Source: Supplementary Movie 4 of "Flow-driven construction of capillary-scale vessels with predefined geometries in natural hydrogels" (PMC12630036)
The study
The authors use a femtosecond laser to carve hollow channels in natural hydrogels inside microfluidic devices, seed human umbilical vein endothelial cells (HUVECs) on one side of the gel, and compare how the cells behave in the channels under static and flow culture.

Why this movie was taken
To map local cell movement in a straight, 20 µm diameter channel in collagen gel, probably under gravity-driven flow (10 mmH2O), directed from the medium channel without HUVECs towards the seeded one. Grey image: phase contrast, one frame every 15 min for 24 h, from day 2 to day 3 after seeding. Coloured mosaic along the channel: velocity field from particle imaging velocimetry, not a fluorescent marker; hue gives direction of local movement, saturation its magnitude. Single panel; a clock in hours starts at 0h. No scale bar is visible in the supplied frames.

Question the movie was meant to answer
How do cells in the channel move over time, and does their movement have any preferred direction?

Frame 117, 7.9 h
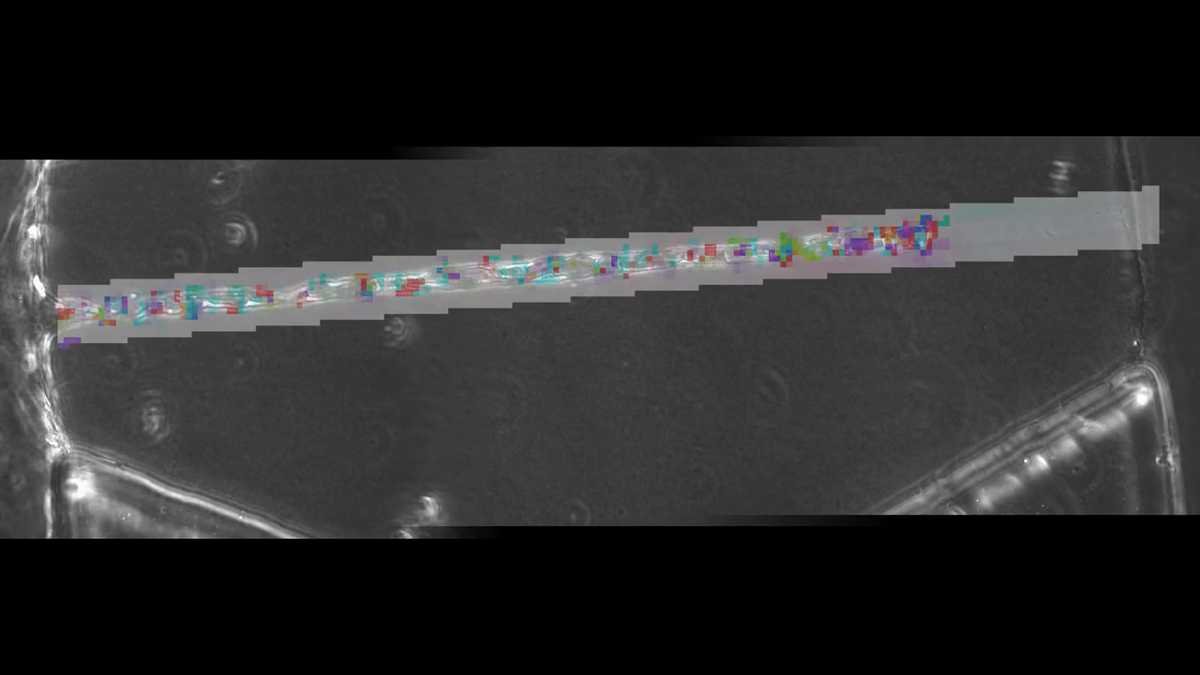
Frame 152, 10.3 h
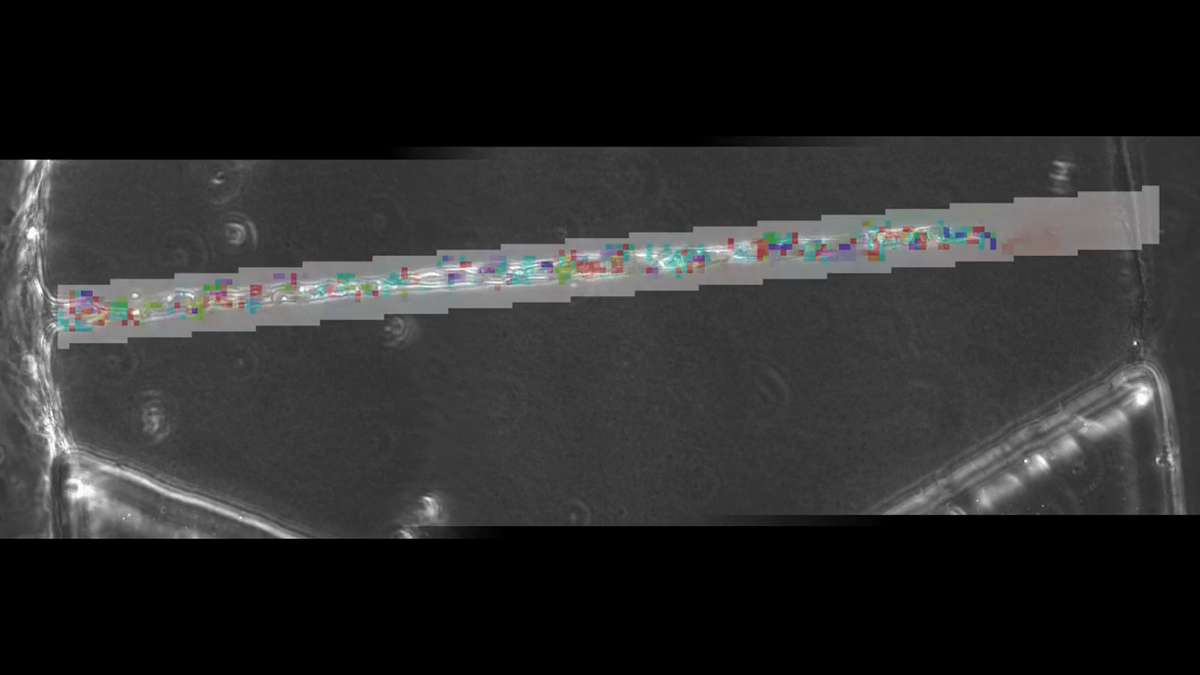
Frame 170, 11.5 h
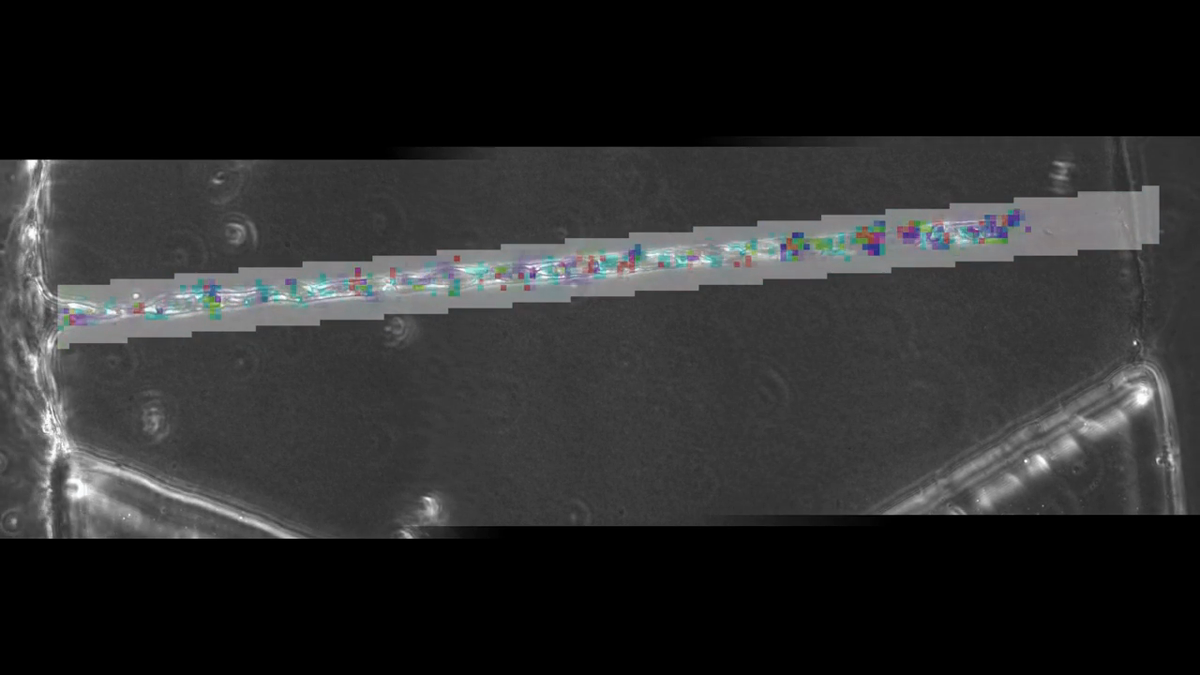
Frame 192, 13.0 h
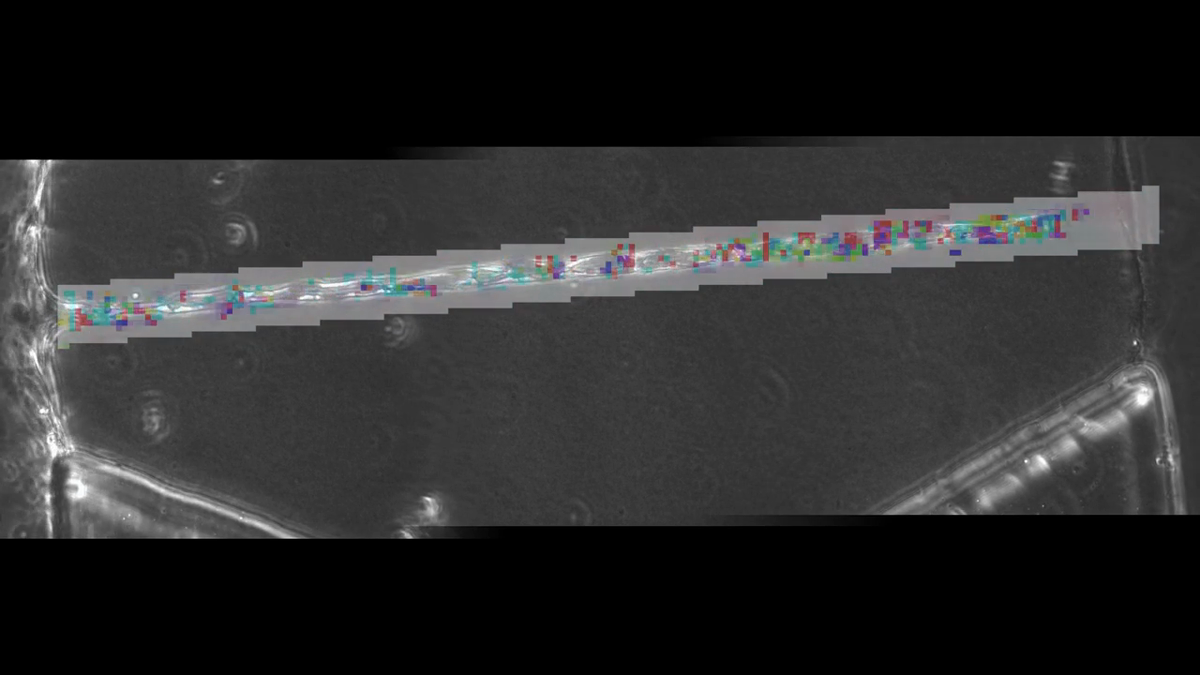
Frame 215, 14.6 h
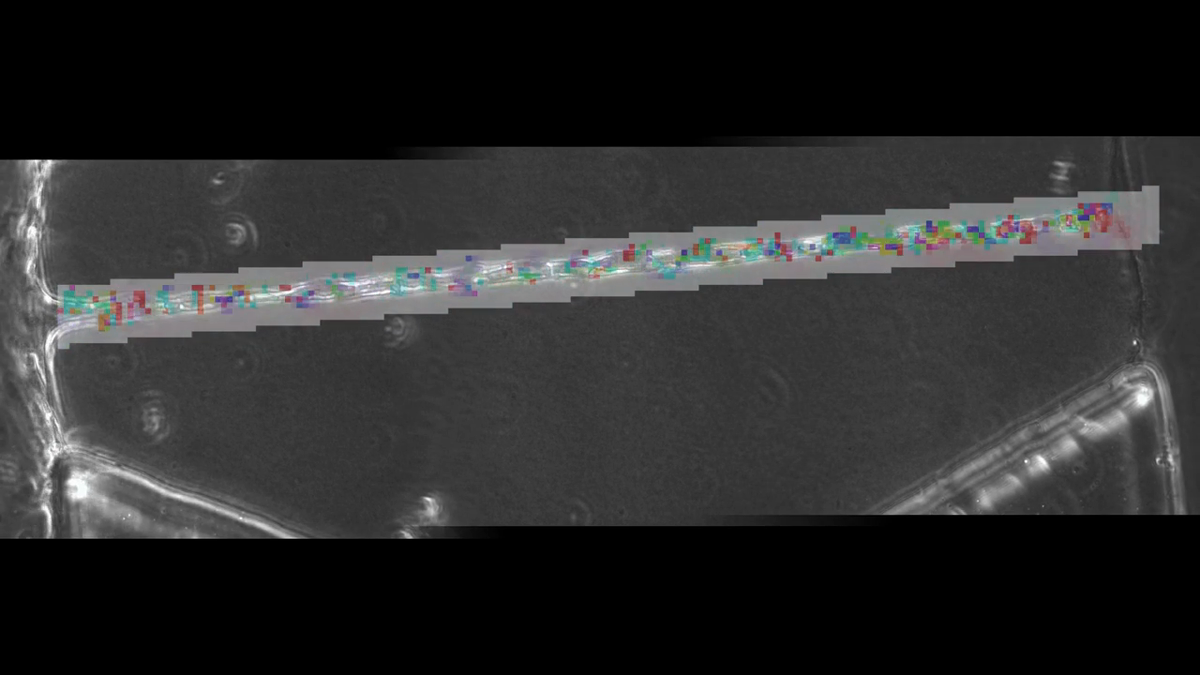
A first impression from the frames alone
The endothelial chain breaks, recoils and heals twice. The frames show the link thinning to a thread and opening at about 6.4-7.4 h and again at 20.0-21.8 h. Each time the follower's end turns bright and rounded, slips back about half a strand width, then re-extends and closes the gap. The earlier thread forms while the leader outruns the chain. The later one is a slender stretch that had travelled toward the exit with its neighbours since about 15.5 h. Recoil implies that the link carried tension. Rupture of a VE-cadherin contact or of a thin tail is inferred. Recurrence with the same sequence suggests that cohesion fails when front speed exceeds resupply, and that contact re-forms by chasing rather than by the leader waiting. Mitotic rounding is a weaker alternative, since no daughters are resolved.

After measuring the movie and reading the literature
Vessel-forming cell chain thins, parts and closes again
In one filmed tunnel under flow, the visible bodies of crawling blood-vessel cells separated three times near the front and closed up again twice, although the paper describes this chain as growing without disruption; whether the cells truly let go of each other cannot be seen.

In one filmed channel, human endothelial cells advance as a narrow strand against a slow flow. The first reader saw the strand break, recoil and heal twice. The coloured overlay hides much of this, but another supplementary movie is the same recording without it.

No label for membrane, junction or nucleus exists here, no link was cut, and there is no second flow channel. Rupture, tension and division are therefore untested.

What is seen: three gaps between visible cell bodies, two of which close. At 5.75-6.25 h the link narrows to a dark thread; the gap reaches about 28 µm and closes by about 8.25 h. The second, from a thin link present at about 13 h, reaches about 32 µm at 20 h, nearly closes at 20.75 h, reopens at 21 h and closes by 21.5 h. The third, missed by the first reader, opens at 22.5 h and stays open.

Whether cells let go is uncertain. Threads are visible at the first two gaps and their interiors are more textured than bare channel, the second only slightly; the first has no bare reference in its own columns, and halos may contribute. The third becomes indistinguishable from bare channel. I favour very thin processes that may part briefly, at about 55%.

The mechanical reading is weaker. The follower slips 9-13 µm over an hour, and in one of two gaps this starts with the thread intact, as active retraction would. Against that doubt, the leading group's rear jumped 23 µm within 15 min at 21 h. The sequence is not the same twice: the second rounded cell was bright for hours beforehand. Closure is not pure chasing, as the leading rear moved back in both events. The second gap widened after the front had reached the exit, so outrunning the supply is not a general cause. Division in the first event is not excluded.

The paper says that under flow the structure elongated "without disruptions of cell–cell adhesion". Its 6 h panel shows the thread outlined as a neck, its 12 h panel follows closure, and its 24 h outline omits an exit group. The sentence is too strong for this movie at phase-contrast resolution, but is not disproved for junctions. In the one static channel gaps were more numerous, yet one also closed for a time, so closure is not unique to flow. I did not open mmc2-mmc8.

Cohesive backward movement is known in aortic sprouts, and rupture of confined strands in cancer cells. This is a new case of a known kind, from one channel.

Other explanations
1. Complete rupture and re-formation of contact in at least one of gaps 1-2: 35%. For: no traceable line at 6.5-6.75 and 21.0 h; the one-step 42 px jump of the leader's rear; gap 3 truly empty. Against: residual texture, threads just before or after.
2. Mitotic rounding of the follower: 15% for gap 1, 10% for gap 2. For: clean bright ring at 6.25 h and possibly two bodies at 6.5 h, so division is not excluded. Against: teardrop drawn out into the thread at 6.0 h; in gap 2 the bright cell changes shape from 15 to 20 h, too long for ordinary mitosis. No daughters tracked; no nuclear label.
3. Flattened wall-lining cells with an open lumen, no gap: 15%. For: a clearly cellular dark stretch is just as long (61 px at 11.25 h, texture 6.5). Against: gap 2 texture is far lower.
4. Overlay, stitching or focus artefact: under 3%; seen in clean mmc11, drift about 1 px.
5. Flow pushing the follower back: may add to the slip, since flow opposes elongation; untested. Bridged gaps also occur without flow. Rivals overlap, so values do not sum to 100%.

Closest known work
Nearest opened: PMC6594931 (passages): mouse aortic sprouts; cohesive to-and-fro movement, U-turns, attraction between neighbours, dependence on incoming cells. Same: endothelial cells keep contact and move backwards. Differs: no tunnel, no opposing flow; gap opening and closure not described in the passages read.
PMC12630036 (source, large part read): same channel; thinning and splitting reported for static only, disruption denied under flow.
PMC12410839 (passages): cancer-cell strands rupturing in microchannels; reattachment explicitly not considered.
PMC4776176 (search opening only): endothelial leaders linked by discontinuous adherens junctions on micropatterns. PMC6697031 (search opening only): HUVEC networks under interstitial flow. PMC6779758 (word search): nothing relevant.
Left as new: timed gap opening and two-sided closure in one confined endothelial strand under opposing flow, in a movie described as undisrupted.

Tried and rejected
(a) Recovering the grey image from the overlay by maximum channel worked only partly; mmc11 made it unnecessary. (b) Idea that gaps 1 and 2 are one weak junction failing twice: came out negative; the darkest path joining them (mean 61.4) was no better than paths between arbitrary endpoints (55.5-65.5) and jumped backward at 11.25-12.5 h. (c) Bright-pixel gap detection also flags dark spread cells (11.25 h), so width alone is not evidence of separation. (d) Dark-line contrast normalised by local spread did not separate thread from bare wall (gap 1: 1.4-1.9, bare 1.6-3.0).

